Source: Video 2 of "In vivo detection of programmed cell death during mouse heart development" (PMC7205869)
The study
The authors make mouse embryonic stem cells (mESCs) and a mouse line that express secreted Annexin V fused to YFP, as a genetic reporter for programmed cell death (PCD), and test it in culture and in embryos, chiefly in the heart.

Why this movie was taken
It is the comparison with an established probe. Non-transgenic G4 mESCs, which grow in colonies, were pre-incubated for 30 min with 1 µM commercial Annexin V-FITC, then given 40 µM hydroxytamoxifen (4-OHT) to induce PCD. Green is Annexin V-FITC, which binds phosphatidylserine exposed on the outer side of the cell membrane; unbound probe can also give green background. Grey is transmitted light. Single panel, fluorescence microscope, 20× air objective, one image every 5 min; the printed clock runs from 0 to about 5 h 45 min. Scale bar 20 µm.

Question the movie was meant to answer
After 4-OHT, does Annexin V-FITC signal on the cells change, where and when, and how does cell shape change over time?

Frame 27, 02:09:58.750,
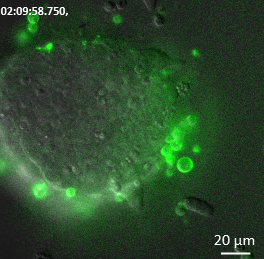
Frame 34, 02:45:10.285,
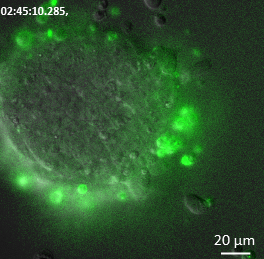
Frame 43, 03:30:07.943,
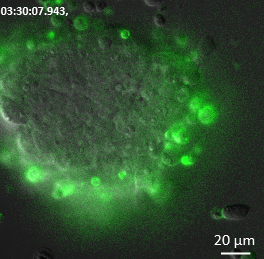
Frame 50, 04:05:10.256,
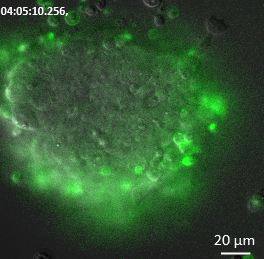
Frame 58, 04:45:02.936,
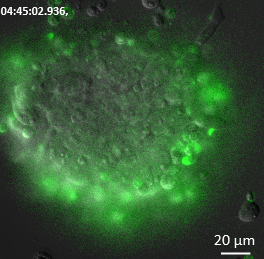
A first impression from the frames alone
Smooth PS-exposing ring bodies become small intense clumps within one interval, then stay anchored while the colony slides past. Seen: the first ring is round and dim-centred from frame 24 to 30 and is a compact clump by frame 32 (notes: between 2 h 25 and 2 h 30). The second is a ring at frame 48 and a clump by frame 50. By eye, the first ring shifts roughly 15 µm toward the cluster between frames 24 and 28, is nearly still by frame 30, and collapses there. Both clumps then hold position to the end, while colony features move by 10 µm or more. Inference: a swollen body with a still-closed membrane settles or docks, ruptures, and its membrane crumples onto the substrate with its bound probe. Smooth ballooning followed by sudden collapse looks more like lytic death or secondary necrosis than gradual apoptotic shrinkage. The link between stopping and collapse rests on one well-followed case.

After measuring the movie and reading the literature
Round dying cells suddenly collapse into bright clumps
After a toxic drug dose, three of nine round dying stem-cell bodies that could be followed turned from smooth spheres into small, bright, irregular clumps between two images five minutes apart, perhaps because their outer membrane burst, which was not tested.

What is missing comes first: no dye-entry or cytosolic marker was recorded, so whether these membranes burst is untested.

What is seen is real. Mouse stem cells shed from a drug-treated colony expose phosphatidylserine and appear as green rings. Of nine isolated bodies that could be followed, three became small bright clumps within one five-minute interval: two of six in Video 2, one of three in Video 1; five did not and one was ambiguous. Ring A is a smooth sphere about 10 µm across in frame 30 and a lumpy clump in frame 31. Ring B is a ring in frame 48 only, and a clump in 49. The Video 1 body, labelled by a different, genetically encoded probe, was followed for about ten frames before frames 44-45. Transmitted light changes too, so display scaling is not the cause, and defocus makes rings broad and dim instead.

Evidence for rupture is mixed. Abrupt loss of footprint without blebbing beforehand favours it. Ring A also widened slightly, from about 9 to 10.3 µm, but in half-pixel steps, and a second fit is not monotonic. Total green does not help. Ring A kept about 70-80% or more, with clipping. Ring B lost green (14.6k to 10.5k, then lower). The Video 1 body gained about a third, but uncollapsed neighbours gained as well, so that rise is not evidence. The remnant of ring A has several lobes, which fits the authors' fragmentation. I put lysis at about 55% and fragmentation at about 33%.

The 'settles, then ruptures' idea is not supported. Ring A alone rested before collapsing. The Video 1 body was carried with the colony before and after. Afterwards clump A does hold still while the colony moves about 20 µm, but clump B drifts about 5 µm.

The paper reports the end state: after about 2.5 h bodies 'further fragment into smaller vesicles' and remain for 3 h. Fig. 1f shows ring A just before collapse, then jumps to 325 min. Sudden collapse is neither described nor measured. Live rupture of swollen or post-apoptotic bodies is known (PMC6994697; PMC5216131), so this is a new case of a known kind, with only the Annexin ring-to-clump appearance in these cells left as new. Propidium iodide imaging every 30 s, with an untreated control, would decide the cause.

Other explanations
1) Apoptotic fragmentation or contraction into a tight cluster of closed bodies, no rupture (the authors' reading): about 33%. For: multi-lobed remnant in transmitted light, cleaved caspase-3 at 24 h (Fig. 1d), no specific gain of probe at collapse, pieces persist. Against: completed within one interval without visible blebbing before it in 2 of 2 well-followed cases; footprint drops. 2) Ring leaves and another body arrives, or focus change: about 8%. For: ring A can move 16 px per interval, ring B has one prior frame, debris focus shifts at 47-48. Against: no displaced ring in full frames; Video 1 body tracked continuously. 3) Tearing by contact with substrate or neighbours: about 4%. For: ring A stopped beside the cluster. Against: Video 1 collapse during transport. Clipping exaggerates brightness but cannot make the transmitted-light change.

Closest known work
Nearest, PMC6994697 (opened): quantitative phase time-lapse of dying prostate lines; swelling and rupture mark lytic death, and post-apoptotic bodies 'crack' with a steep loss of cell mass, called secondary necrosis. Same: abrupt end of rounded dying bodies seen live. Differs: human adherent lines, other drugs, mass plus PI and caspase signals. Left as new here: only the Annexin V ring-to-clump appearance in 3 of 9 bodies of 4-OHT-treated mouse ES cultures, with rupture untested. Also PMC5216131 (opened): caspase-3-cleaved DFNA5 drives ballooning secondary necrosis, time-lapse every 2 min; without it macrophages form small bodies. PMC5752838 (opened): review of programmed membrane rupture. PMC12401683 (opened in passages): NINJ1 and stability of apoptotic bodies. PMC5261025 (opened in passages): live Annexin V kinetics; no collapse in passages read. PMC13551091 (not opened, abstract): 4-OHT and noncanonical ferroptosis in lung cancer cells, a lead only.

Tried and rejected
Probe gain after collapse as a sign of rupture: withdrawn, not specific in Video 1, absent in ring A, reversed in ring B. Docking triggers collapse: 1 of 3 at best, contradicted in Video 1. Conserved probe as a rule: holds roughly for ring A, not ring B. Focus change as cause: rejected for ring A and Video 1, weaker for ring B. Upper-left small ring to bright dot, frames 12-13: out of focus, not counted. Lower-right ring, frames 68-69: smaller round lobes, no bright clump, counted as ambiguous. Transmitted-light threshold area: unstable, used as a range. Literature searches found no direct match for the ring-to-clump Annexin readout.

